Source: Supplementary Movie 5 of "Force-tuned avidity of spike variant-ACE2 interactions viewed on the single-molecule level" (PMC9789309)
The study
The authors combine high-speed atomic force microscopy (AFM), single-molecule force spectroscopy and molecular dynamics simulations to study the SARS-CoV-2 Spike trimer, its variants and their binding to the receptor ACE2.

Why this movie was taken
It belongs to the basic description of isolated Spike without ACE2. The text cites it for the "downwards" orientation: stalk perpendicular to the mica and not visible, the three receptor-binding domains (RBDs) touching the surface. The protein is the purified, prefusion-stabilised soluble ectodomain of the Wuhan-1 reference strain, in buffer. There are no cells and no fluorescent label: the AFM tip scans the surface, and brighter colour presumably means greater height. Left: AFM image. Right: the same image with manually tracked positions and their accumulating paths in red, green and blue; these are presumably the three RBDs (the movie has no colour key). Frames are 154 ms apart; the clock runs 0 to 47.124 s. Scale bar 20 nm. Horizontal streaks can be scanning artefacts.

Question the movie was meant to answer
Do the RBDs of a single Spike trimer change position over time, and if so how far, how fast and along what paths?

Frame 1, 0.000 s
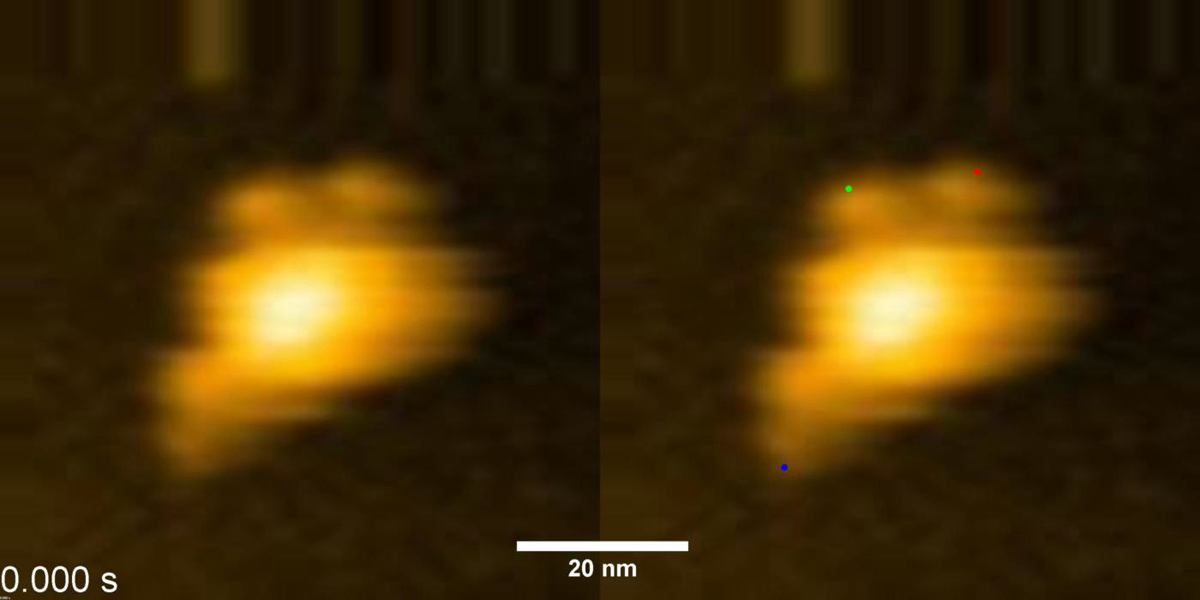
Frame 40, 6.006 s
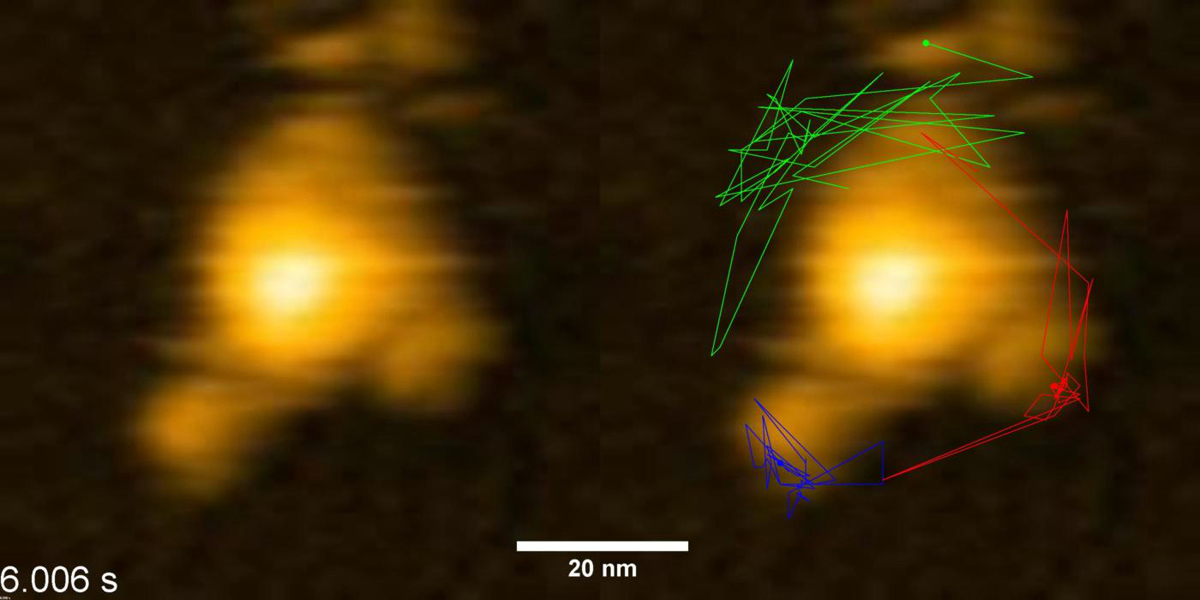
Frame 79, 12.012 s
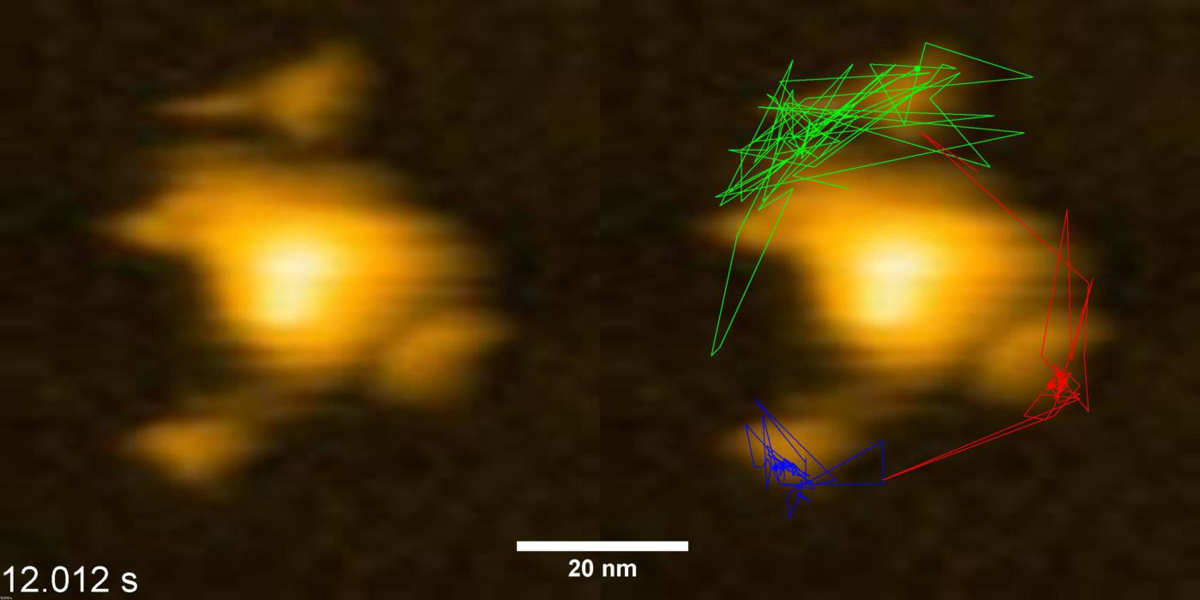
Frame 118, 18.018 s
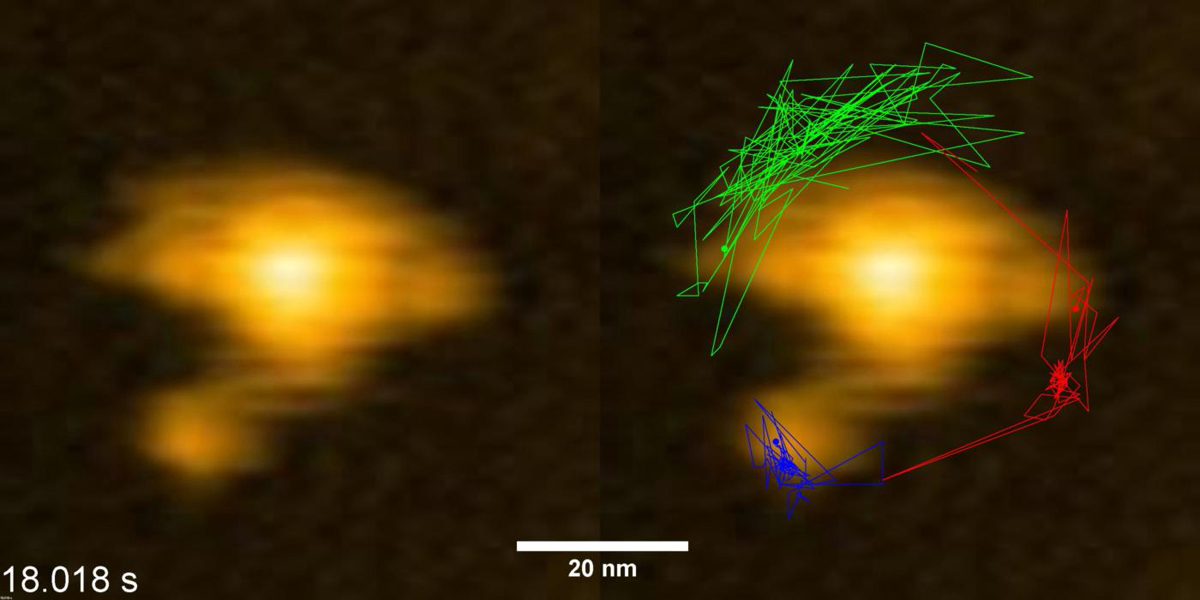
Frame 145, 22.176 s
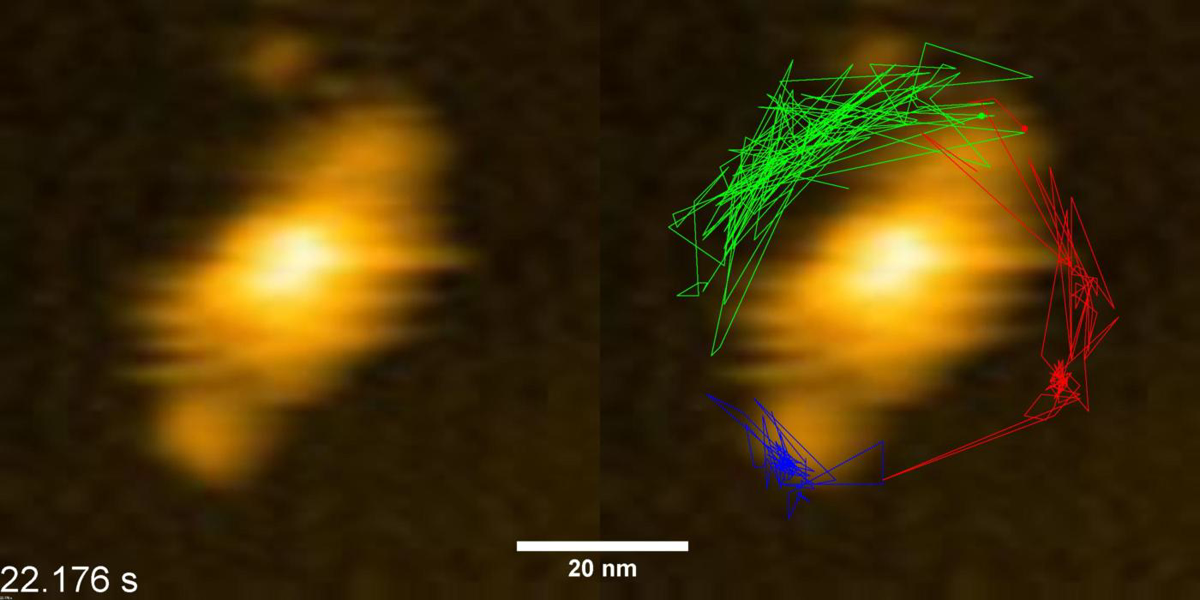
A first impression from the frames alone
The stack looks registered on the molecule, so the still core and the 'mica-fixed' sites may partly be products of alignment. Seen: vertical bands resembling a repeated edge row fill a strip at the upper border in frames 1 and 304 and a smeared patch at the lower border in frame 232. By eye against the scale bar the strips are roughly 5-10 nm deep. They lie on opposite borders at different times. Inference: frames were shifted to follow the trimer and the gaps were padded. If so, the small core displacement in my notes does not show that the core was immobile on the mica. A site fixed in this movie is fixed relative to the head, and is mica-fixed only if the shifts were pure stage drift. This weakens my attribution of resting sites to surface chemistry and leaves tether geometry as an equal candidate.

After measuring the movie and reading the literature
Spike movie frames were shifted to steady it
The frames of this Spike movie were slid by a few nanometres to hold the molecule in place, as the authors' Methods state, so the movie alone cannot show that its centre or the resting places of its arms were fixed to the surface.

What cannot be tested comes first. There is no raw recording, shift log or second fixed particle, so whether each shift was stage drift or molecular movement stays open. A mica-texture substitute failed its own control.

The movie shows one Spike trimer whose bright core stays central while its lobes swing. Is that stillness the molecule's or the alignment's?

Alignment is real. Copied edge strips appear at the top in 31 and at the bottom in 122 of 307 frames. After calibration with known shifts, the top strip is 7.6 nm deep in frame 1 and 2.2-3.6 nm in the quoted frames from 303 on. A left strip shrinks from 2.8 nm to a mean of 0.9 nm by frames 100-130. The patch in frame 232 is mostly streaky material; its copied strip is 1.1 nm. The first reader's 5-10 nm therefore holds for frame 1 only. Padding also appears in 3 of 5 other movies opened (1, 3 and 4), not in 2 or 10.

The paper says so: Methods describe drift correction with Image Stabilizer, tracking, and normalisation to the central domain. Supplementary Fig. 2d draws a core that itself moves.

One result goes against the simplest account. In 7 of 307 frames (246-252) strips occur on opposite borders, which a single rigid shift did not produce in 20 simulations. A second processing step is likely but untested.

How much does it matter? Over frames 20-287 visible strips vary by 1.3-2.4 nm per border, against an RBD reach of 10-20 nm. That makes it fairly unlikely that alignment created the resting sites, but a crop after alignment could hide larger shifts, and I did not recompute the sites.

Abrupt strip changes above 2 nm occur at 5 of 306 transitions. At 1-2 and 302-303 the displayed core hardly follows, suggesting a real change of scan position of roughly 5 and 3 nm. Around 286-298 strip and core step together (r=0.73, n=12), suggesting that alignment moved the core; in quiet stretches the link is weak (r=0.19-0.26). Frame 291 holds two cores 6.9 nm apart, which one rigid shift cannot make. A hop, a scanner or tip offset, and processing all remain possible.

Conclusion: a sound caution, already declared in Methods. It removes any claim of core immobility from this stack, does not show that the resting sites are artefacts, and leaves surface chemistry and tether geometry undecided.

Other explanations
1. No registration; strips are scanning or compression artefacts. For: none in Movies 2 and 10. Against: Methods; exact row copies; three borders; Movie 1 repeats. 0.03.

2. Registration follows lobes and adds core jitter. For: re-registering a core-locked copy shifts it by SD 0.65-0.67 nm, up to 2.7 nm; strip and core steps correlate in frames 286-298 (r=0.73, p=0.011, n=12) and around 244-254 (r=0.67, p=0.045, n=10). Against: in the three quiet stretches r is only 0.19-0.26 (p 0.065-0.12 in two, 0.04 in one; five tests, uncorrected). The high agreement in a check is circular. Some contribution 0.55; that it produces the resting sites 0.05.

3. Abrupt changes are real trimer hops on mica. For: doubled core in frame 291, which one rigid shift cannot make. Against: scanner or tip offset predicts the same; the no-single-shift frames weaken any back-calculation. Hop 0.35, scanner/tip 0.45, processing 0.2.

4. Resting sites set by surface chemistry or by tether geometry: not tested, cannot tell.

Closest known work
PMC9789309 (source, opened): already states the registration and head-centring; left over are only shift sizes, the opposite-strip frames and the abrupt steps.
PMC10511241 (CENP-A chromatin HS-AFM, passages opened): drift taken from particles that do not move and must share a direction; this is the reference missing here.
PMC7592071 (HS-AFM Kalman smoother, passages opened): motion during a raster scan can miss or duplicate part of a molecule, the same kind of effect as the doubled core in frame 291.
PMC8655078 (fiducial-free drift correction): seen in search only, not opened.

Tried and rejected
Mica texture as an independent reference: the apparent fixed pattern was mostly the halo around the molecule; with stricter masking even odd/even controls did not peak at zero. No power, not used.
First re-registration script diverged through a sign error (discarded). The corrected one recovered injected motion to 0.03-0.04 nm, but the residual on the real stack (SD 0.88/0.61 nm) is not near zero, so it does not independently show that the stack was already registered.
Core versus lobe-dipole correlation: both contain the core position, circular.
Uncorrected strip depths in my first draft: 1.2-1.6 nm too deep, as the control showed.
Right-hand strip: depth at the panel boundary not reliable, not used.
Automatic depths in Movies 3 and 4: spoiled by compression blocks.

